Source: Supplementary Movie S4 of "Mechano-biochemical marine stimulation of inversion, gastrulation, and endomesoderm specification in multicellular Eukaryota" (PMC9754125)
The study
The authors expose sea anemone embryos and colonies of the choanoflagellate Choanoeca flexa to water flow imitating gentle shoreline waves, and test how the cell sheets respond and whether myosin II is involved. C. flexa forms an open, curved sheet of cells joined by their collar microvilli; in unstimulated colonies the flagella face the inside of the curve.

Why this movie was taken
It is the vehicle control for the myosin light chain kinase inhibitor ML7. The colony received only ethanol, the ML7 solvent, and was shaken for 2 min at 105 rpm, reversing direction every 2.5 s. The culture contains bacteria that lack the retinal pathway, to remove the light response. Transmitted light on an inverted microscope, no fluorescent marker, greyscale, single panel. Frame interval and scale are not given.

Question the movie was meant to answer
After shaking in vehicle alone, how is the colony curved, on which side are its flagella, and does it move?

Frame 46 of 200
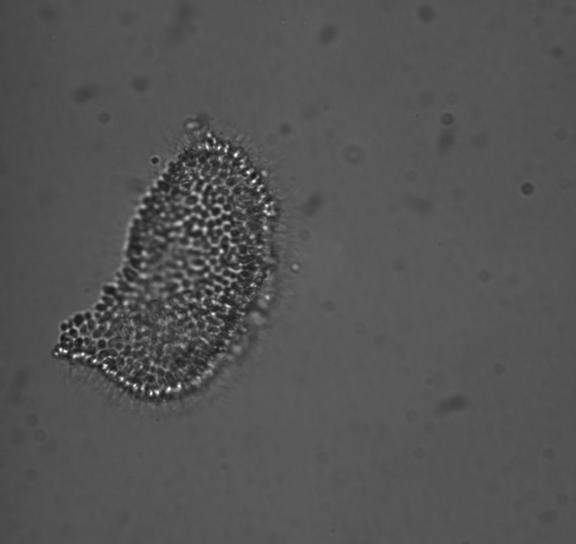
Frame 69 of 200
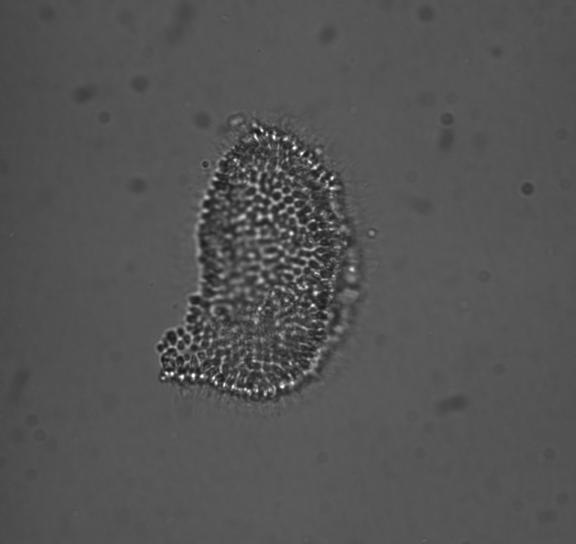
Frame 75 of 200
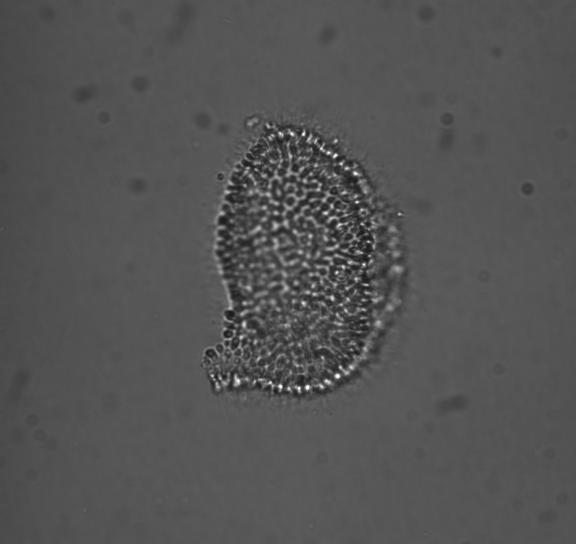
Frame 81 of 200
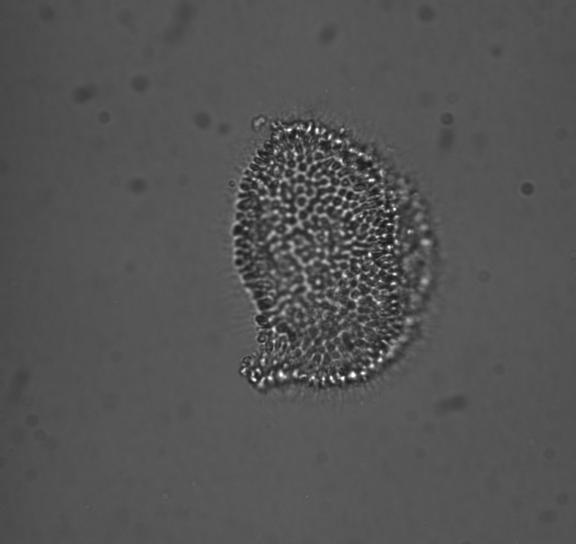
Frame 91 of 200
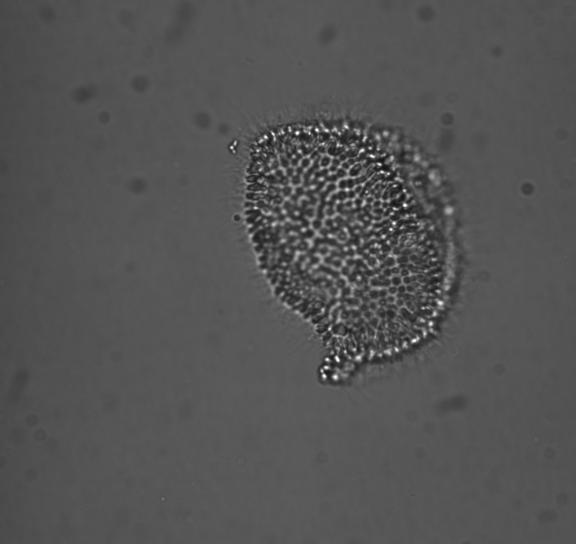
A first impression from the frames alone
The flagella-out cup travels convex side first when its axis lies closest to the image plane. Seen: from about frame 57 to 91, with settled specks still, the body centre advances by more than half the colony's length, convex side leading. The fringe of probable flagella is on that leading side. Established: a choanoflagellate flagellum normally pushes water away from the cell, so outward flagella should drive the cup concave side first. Inference: the notes blamed tilt out of the image plane. Yet frame 57 is the narrowest profile, where the cup axis should lie nearest the image plane and an axial component should show best. The anomaly is therefore stronger than stated. Options are background flow, interaction with the chamber floor, unequal beating across the cup, or a different flagellar stroke in this state.

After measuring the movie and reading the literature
Flagella-out choanoflagellate cup briefly drifts bulging side first
In one colony, during its single side-on pass, a cup of choanoflagellate cells moved with its flagella-covered bulging side in front, the reverse of what outward flagella should do; the water was not carrying it, but the cause could not be settled, and lopsided swimming near a surface is at least as likely as anything new.

What could not be tested comes first. The movie gives no depth, no vertical speed, no distance to the floor, no visible beat direction and no frame interval, so the cause of the motion stays open. It also rests on one colony, in its only side-on pass (1 of 1); none of the four other movies could test it.

A Choanoeca flexa colony that has turned inside out carries its flagella on the bulging face. Such a flagellum pushes water away from its cell, so the cup should travel mouth first, and the published model is built that way. In frames 57-91 this colony does the opposite. Its centre moves 164 px, half its length, with the flagellar fringe on the leading side and little on the trailing side. The cup is near profile: its outline is narrowest around frames 56-64 and the in-plane spin of its cells nearly stops in frames 48-57. By frame 85 it has tipped out of profile, so the claimed window is too long.

One support was wrong. Most 'settled specks' are dirt on the optics and stay put when the stage is moved. The conclusion survives: a speck that did ride on the dish is in place at both ends of the window, and six distant particles move at about 0.11 of the colony's speed along its heading (bootstrap -0.21 to 0.29).

Whether this is true axial swimming is where the evidence splits. Against it, frames 18-44, much more face-on, are nearly as fast as the profile frames (5.55 against 5.87 px per frame) on a similar heading. And in frames 100-200, face-on, the heading turns with the body, 312 degrees against 272, which shows a sideways velocity fixed in the body. For it, across the movie the colony is faster the narrower its profile (r -0.63; -0.60 within frames 49-80), and the late face-on frames are less than half as fast (2.57). Before frame 80 the heading is so steady that body-fixed and lab-fixed directions cannot be separated.

I favour lopsided propulsion with a wobble, probably altered by a surface, at about 55%. Lopsided beating is known in choanoflagellate rosettes and rolling near a wall in bacterial rosettes. Axial convex-first swimming keeps about 17%, a changed stroke about 5%.

The source paper says only that such colonies swim; Figures 5 and 6 and the supplement's C. flexa notes add no direction. What is left as new is one unexplained counter-example to a mouth-first expectation.

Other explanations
Axial convex-first swimming with a normal stroke (uneven beating, cup shape or surface coupling): about 17%. For: 5-7 px/frame along the minor axis in profile; speed rises as the profile narrows (r -0.63 overall, -0.60 in 49-80). Against: frames 18-44 are as fast with the cup much more face-on; still one pass.
Wheel-like rolling on the floor: about 15%. For: known in Caulobacter rosettes near a surface; centre texture lags the edges by 1-2 px/frame in 65-74. Against: texture leads slightly in 20-42, and in-plane spin keeps its sign before and after profile, suggesting a tip and return.
Altered stroke drawing water toward the cup: about 5%. Against: sideways inflow is also what outward-pushing flagella give; the one particle ahead moves away from the front, though it may swim. Not testable at this frame rate.
Wrong geometry (left side is not the mouth): about 5%. Against: left edge lacks a fringe and shows outward cell bodies. No depth data.
Background flow or stage drift: about 3% for 48-91. Against: dish-borne speck still, far tracers at 0.11 of colony speed, upper bootstrap limit 0.29. Six tracers only; partial drift is not excluded.

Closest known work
NEAREST: PMC7616088 (opened), Fung et al. 2023. Same: C. flexa, flag-out state, motility. It treats cells as pushers that swim with flagellum and collar rearward, with raft thrust opposite to the summed flagellar directions, which implies mouth-first motion. Differs: here one cup moves convex side first for about 0.5 body length. Left as new: only that single counter-example, unexplained. Its supplement and videos were not read.
PMC7616083 (passages opened): uncorrelated, off-centre beating gives stochastic helical swimming in S. rosetta. Same: lopsided thrust in a choanoflagellate colony. Differs: rosettes, not cups.
PMC7568532 (passages opened): Caulobacter rosettes roll near a surface. Same: aggregate travelling by a wall. Differs: bacteria, rotary flagella.
Brunet et al. 2019 (Science), the likeliest place for direction data, was not returned by the searches and was not read.

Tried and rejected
Specks as proof of still water: most are on the optics. My own earlier speck candidate at (138,86) was also on the optics, since it is in place before the jump. Background flow: disfavoured by one tracked dish speck, one later speck and six tracers. My earlier claim that speed does not depend on tilt: holds only between frames 18-44 and 49-80; over the movie it fails (r -0.63). Forward jet from one tracer: not relied on. Full roll: mixed sign. Repeat in Video3: axis unreadable. Duplicate frames: none. Physical speed: frame interval not stated; colony about 130-140 micrometres long by eye from Figure 5.

